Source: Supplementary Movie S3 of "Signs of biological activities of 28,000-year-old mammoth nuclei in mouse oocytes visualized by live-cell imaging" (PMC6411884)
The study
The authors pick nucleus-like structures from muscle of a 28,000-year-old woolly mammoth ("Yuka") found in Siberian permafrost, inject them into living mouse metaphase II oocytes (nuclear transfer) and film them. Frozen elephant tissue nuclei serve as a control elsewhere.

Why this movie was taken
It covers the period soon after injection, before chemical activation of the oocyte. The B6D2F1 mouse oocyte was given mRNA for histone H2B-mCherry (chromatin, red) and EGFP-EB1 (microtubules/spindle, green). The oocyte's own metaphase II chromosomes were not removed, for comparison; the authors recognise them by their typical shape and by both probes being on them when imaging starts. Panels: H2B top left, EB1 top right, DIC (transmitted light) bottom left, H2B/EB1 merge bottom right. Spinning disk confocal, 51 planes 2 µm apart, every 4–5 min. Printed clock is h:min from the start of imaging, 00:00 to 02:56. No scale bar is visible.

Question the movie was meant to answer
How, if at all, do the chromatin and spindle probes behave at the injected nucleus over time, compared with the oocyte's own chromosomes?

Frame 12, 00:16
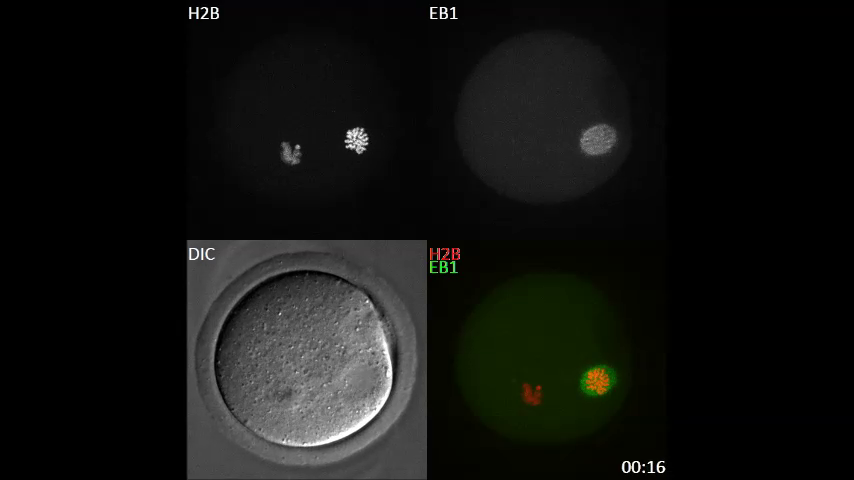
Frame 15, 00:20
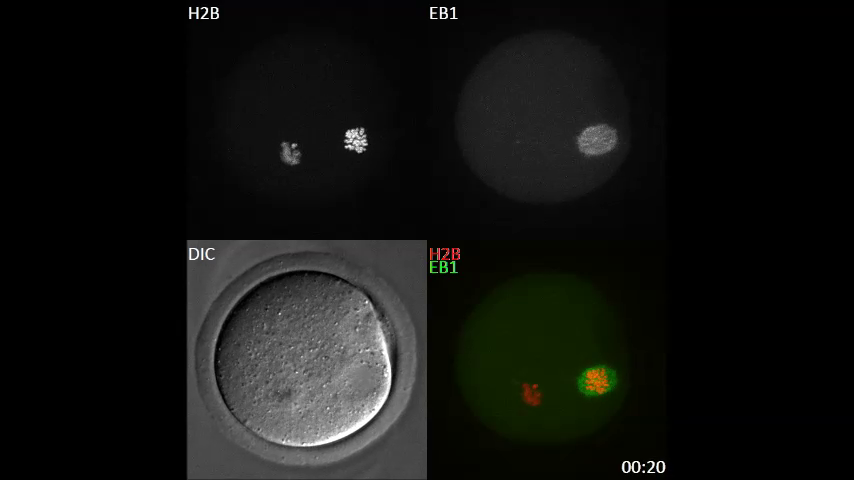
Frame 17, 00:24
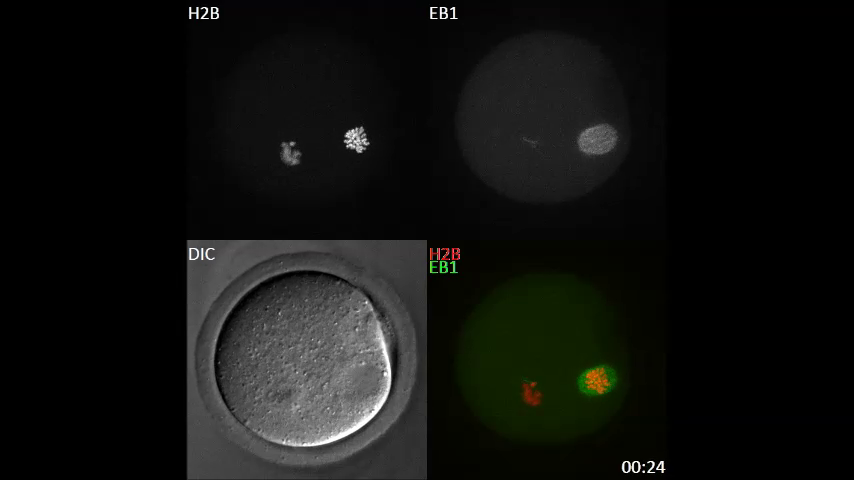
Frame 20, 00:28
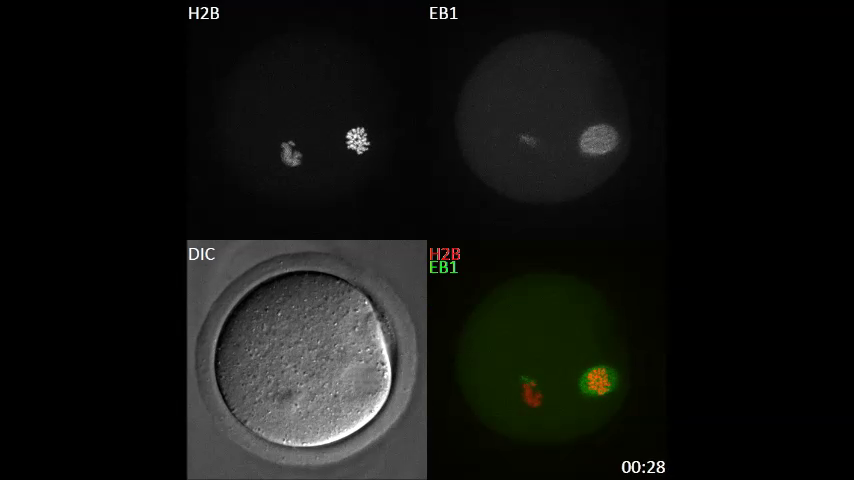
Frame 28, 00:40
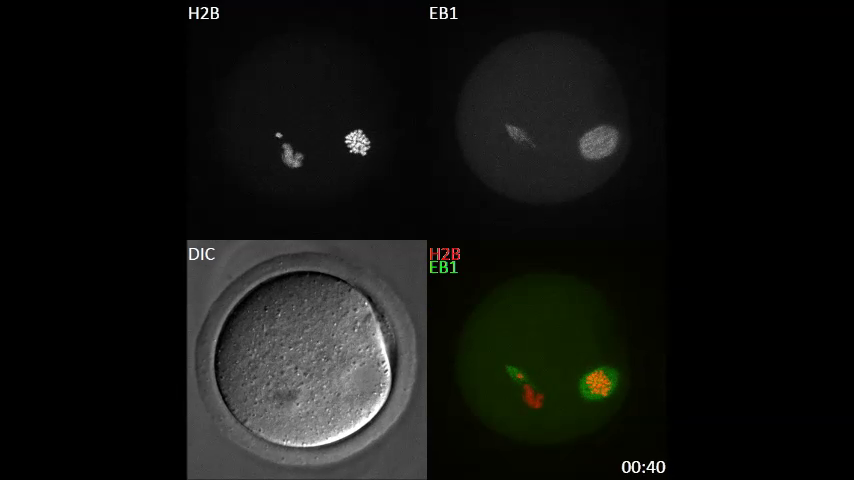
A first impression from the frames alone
The smallest H2B body holds a microtubule array for over two hours while the much larger clump beside it holds none. Seen: the dot leaves the clump by about 00:36, becomes enclosed in a tapered EB1 array, and stays associated with EB1 until 02:56. The clump has far more H2B-positive material but never gathers lasting EB1 around its bulk. Known: chromatin drives spindle assembly through RCC1/Ran-GTP, and more active chromatin normally supports more microtubules. Inference: the two bodies differ in kind, not just in amount. The dot may be a stray mouse chromosome (its H2B total was roughly one-twentieth of the oocyte set) or a rare, better-preserved piece of mammoth chromatin. The first reading would remove the main evidence that mammoth chromatin organises microtubules here; the second would mean that competence survives only patchily.

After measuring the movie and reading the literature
Tiny chromatin dot, not mammoth clump, gathers microtubules
In one mouse egg injected with a mammoth nucleus, a chromatin speck with about a twelfth of the clump's signal held far more microtubule signal than the clump's interior in 37 of 37 images, but whether the speck is mammoth or a stray mouse chromosome, and whether it built the microtubules or only caught them, is untested.

The deciding tests cannot be run on this movie: species-specific DNA staining of the dot, a chromosome count in depth, and a marker for microtubule-organising centres. What follows is one egg.

A mouse egg in metaphase II builds microtubules around many kinds of chromatin; DNA-coated beads suffice (PMC2664963). So it is odd that a large mammoth clump stays bare inside while a speck beside it does not. That contrast is real. The dot has about 8.5% of the clump's H2B signal, yet in 37 of 37 images where it is separate its EB1 exceeds the clump interior: 15-45 grey levels above cytoplasm against at most 5, with 58-75 on the oocyte's own plate.

The stronger claim, that the dot organises microtubules and the clump cannot, is not shown. A lone EB1 focus lies outside the chromatin in three images before the first array, and a streak then reaches the dot. At 01:36 a second array starts at the clump's edge, about 50 pixels from the dot, and fuses with the first; the joint array touches the clump outline in 16 of 17 later images. The dot ends at the array's margin, and after activation begins outside its core before moving in. I infer capture of roaming asters, at about 0.5. Against this, the second array began one pixel from the clump, so the clump edge may itself nucleate.

It does not generalise: 0 of 3 eggs in Movie S1 show a detached dot, and one of the two mammoth eggs there gathers EB1 against its chromatin.

Origin is undecided. For mouse: about 1/22 of the plate's H2B, compact from the start, H2B rising at the mouse rate rather than the clump's, and mammoth DNA mostly 150-170 bp. For mammoth: it starts on the clump and does not halve when mouse sisters part. The kinetic test did not replicate cleanly in the continuation.

The paper already shows this dot and its spindle in Fig. 3g,h and calls it mammoth; Table S9 #42 probably lists it, although its 'constant' fluorescence does not match the rise I measure. What remains is the measured contrast, the second array, and an untested identity on which the authors' reading of this egg rests. Sham-injected eggs and FISH would settle it.

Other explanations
MECHANISM. Aster capture 0.5 (above). Dot nucleates its array alone and the clump is inert, 0.3: against are the outside focus (3 images) and the second array at the clump; for is the dot's lasting association in 37 of 37 images. Other, including spill from the oocyte spindle or clump EB1 hidden in depth, 0.2. Artefact under 0.05: bleed-through would mark the clump too; no splices found, only repeats.

ORIGIN 1, stray mouse chromosome or chromatid, 0.45. For: H2B about 1/22 of the plate; brighter than the clump from frame 1; main-movie H2B slope dot 11.6 +/- 3.6 %/h, mouse 12.2 +/- 0.8, clump 25.4 +/- 1.3, dot/clump ratio -14.9 +/- 3.4 %/h, p = 1e-4; mammoth DNA mainly 150-170 bp and no premature condensation reported. Against: it starts on the mammoth clump; no visible split at anaphase (aperture 2726-3166 before, 3040-3415 just after; display gain rose about 1.25-fold, so about 0.84 of the earlier value where loss of a sister predicts 0.5). A single chromatid or sisters lying together would still fit. The kinetic match fails to replicate cleanly: in the continuation dot sum 16.0 +/- 3.9, dot mean pixel 6.5 +/- 4.6, clump sum 25.6 +/- 0.9, clump percentiles 4.5-17.3, mouse percentiles -8.3 to 16.6 %/h. In the main movie mouse percentile slopes range 4.2-15.4 %/h through saturation and segmentation. Plate not countable.

ORIGIN 2, better-preserved mammoth chromatin, 0.45 (the authors' reading). For: attached start; undivided movement, as kinetochore-free chromatin shows in mouse eggs. Against: compactness, DNA fragmentation, main-movie kinetics.

ORIGIN 3, other chromatin from donor tissue, 0.10: no test.

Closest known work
Nearest: PMC6411884 (source, opened in passages): same dot, same egg, detachment, spindle, capture. Left as new: the measured dot-versus-clump contrast, the second array, the outside focus, and the open question of origin, all n = 1 egg.
PMC2664963 (opened): DNA beads and sperm chromatin without detectable CENP-A induce bipolar spindles in mouse MII eggs and move to one pole undivided; it also cites microtubule self-organisation without chromatin. Differs: no damaged bulk beside a competent piece.
PMC10923512 (passages): fresh cumulus nuclei condense and form spindles in 77% of mouse eggs. Differs: intact donor DNA.
PMC5051731 (passages): MTOC asters converge on chromatin in mouse meiosis I. Differs: stage.
PMC4501430 (passages): MTOC fragmentation; background only.
A search for mammoth nuclear transfer gave only the source.

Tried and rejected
Counting the plate for 19 versus 20 chromosomes: arms overlap. H2B total as chromatid-versus-dyad test: blurred by saturation and projection. H2B kinetics as an origin test: clear in the main movie, not robust in the continuation. Disjunction test: no halving, but not decisive. First crop cut off the dot's array, redone. First S1C display saturated, redone. EB1 patches in S1B were judged by eye, not counted against a noise threshold.

